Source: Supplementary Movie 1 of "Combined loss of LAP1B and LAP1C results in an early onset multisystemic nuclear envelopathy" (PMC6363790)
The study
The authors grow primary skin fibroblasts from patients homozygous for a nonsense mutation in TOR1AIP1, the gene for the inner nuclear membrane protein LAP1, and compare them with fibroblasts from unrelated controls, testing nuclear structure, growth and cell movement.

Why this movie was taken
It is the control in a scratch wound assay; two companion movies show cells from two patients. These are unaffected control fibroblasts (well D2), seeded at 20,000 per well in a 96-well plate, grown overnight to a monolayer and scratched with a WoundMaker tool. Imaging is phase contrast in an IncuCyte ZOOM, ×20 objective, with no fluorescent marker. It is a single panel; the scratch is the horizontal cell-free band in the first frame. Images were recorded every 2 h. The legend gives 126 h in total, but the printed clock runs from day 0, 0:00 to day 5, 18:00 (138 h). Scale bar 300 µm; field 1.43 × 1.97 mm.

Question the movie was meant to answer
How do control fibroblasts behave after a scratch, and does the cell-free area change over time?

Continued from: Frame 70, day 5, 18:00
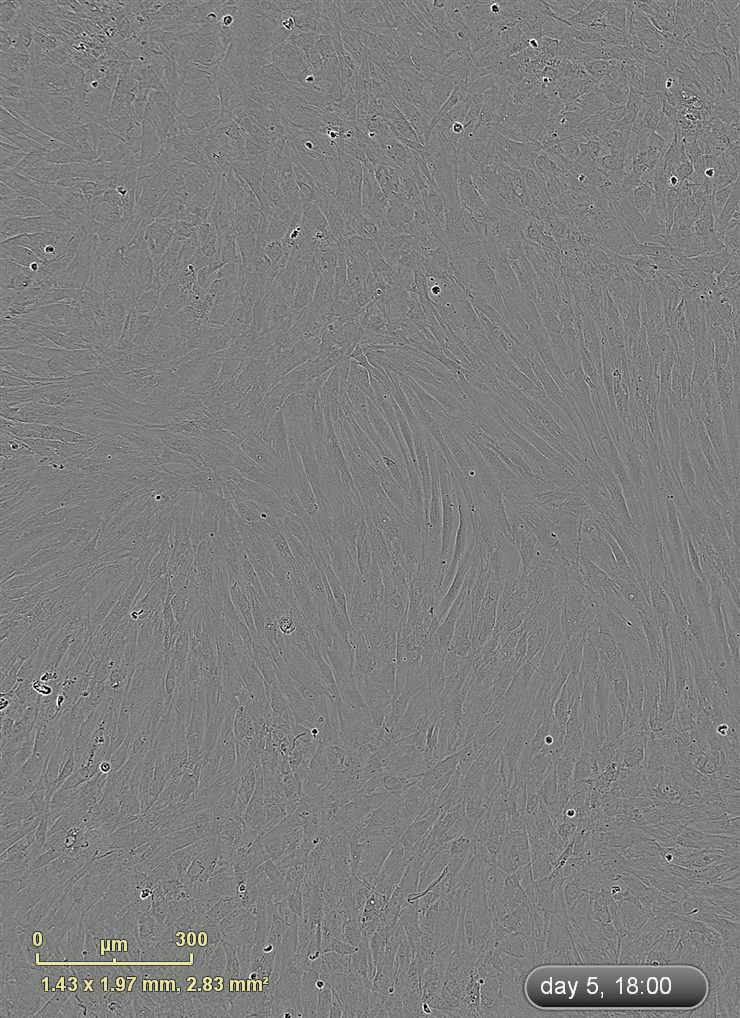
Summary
Control dermal fibroblasts close a scratch mainly by crawling into it as a loose sheet whose edge cells spread, lengthen and pull forward. The advance starts within the first 2 h, as cells piled up at the margin respread, and before most cells could have divided, so migration explains it best, probably driven by lamellipodia and actomyosin. The gap fell from about 750 µm at day 0, 0:00 to 570 µm by 10:00, and to about 355 µm by day 1, 0:00, near 8 µm/h per side. Leaders then ran ahead of weakly attached neighbours. Cells bridged the gap during day 1, leaving pockets; one paused with a concave rim before elongated cells filled it. About 7% of the starting open width remained at day 2, 10:00 and 4% by 16:00. Brief rounding events, many of them paired spheres followed by spread cells, were frequent on days 1 and 2 (about 15 and 19 in the field), fell to about 10 on day 3 and nearly vanished on days 4-5, while the aligned spindle layer kept most of its pattern to day 5, 18:00.

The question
The movie answers clearly for this well: control fibroblasts migrate into the scratch and its cell-free area shrinks almost to nothing. The frames at day 0, 0:00, day 1, 0:00 and day 2, 10:00 show a wide gap, about half its width, then near-complete closure; day 5, 18:00 shows that the layer stays closed. Closure took about 60-70 h, though thin cells and bare substrate are hard to distinguish at the end. In the two companion patient wells, much more of the scratch is still open at 60 h (roughly 40% and 20% of the starting width, against 9% here), but the first of these began as a sparser layer, so density as well as LAP1 loss could explain its delay. The movie answers only partly how much division contributed, because unlabelled cells cannot be traced securely, and one well gives no measure of variation.

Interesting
First, fan-shaped alignment points are clear by day 2. Two persist to day 5, one over the place where a clump of displaced cells spread on day 0, while a third, toward the far side, loses its definite apex around day 4. They could be orientation defects in a layer of rod-like cells, seeded by clumps or colliding streams, and the third may have faded by merging with an opposite defect beside it. In other fibroblast layers cell speed drops sharply with density (PMC10372565), which would help such patterns last. Their persistence is clear; their cause is a guess. Orientation mapping across wells, with or without clumps, would test it.

Second, probable divisions continue after contact, then fade, with the last clear pair at day 3, 18:00. Crowding could slow the cycle with a delay, but so could medium depletion; 2-h sampling misses some mitoses but does so equally on every day. I am fairly sure of the decline, not of its cause. EdU or FUCCI labelling at matched densities, with and without fresh medium, would separate these.

Third, a granular rounded body, traceable from the wound margin at day 0, 16:00 to the end, moves toward the gap with the sheet, reverses direction and touches different cells. It may be a stressed cell or corpse carried by neighbours. Its persistence and movement are fairly secure, its identity is not. Viability, caspase and membrane dyes with faster imaging would show whether it lives or is dragged.

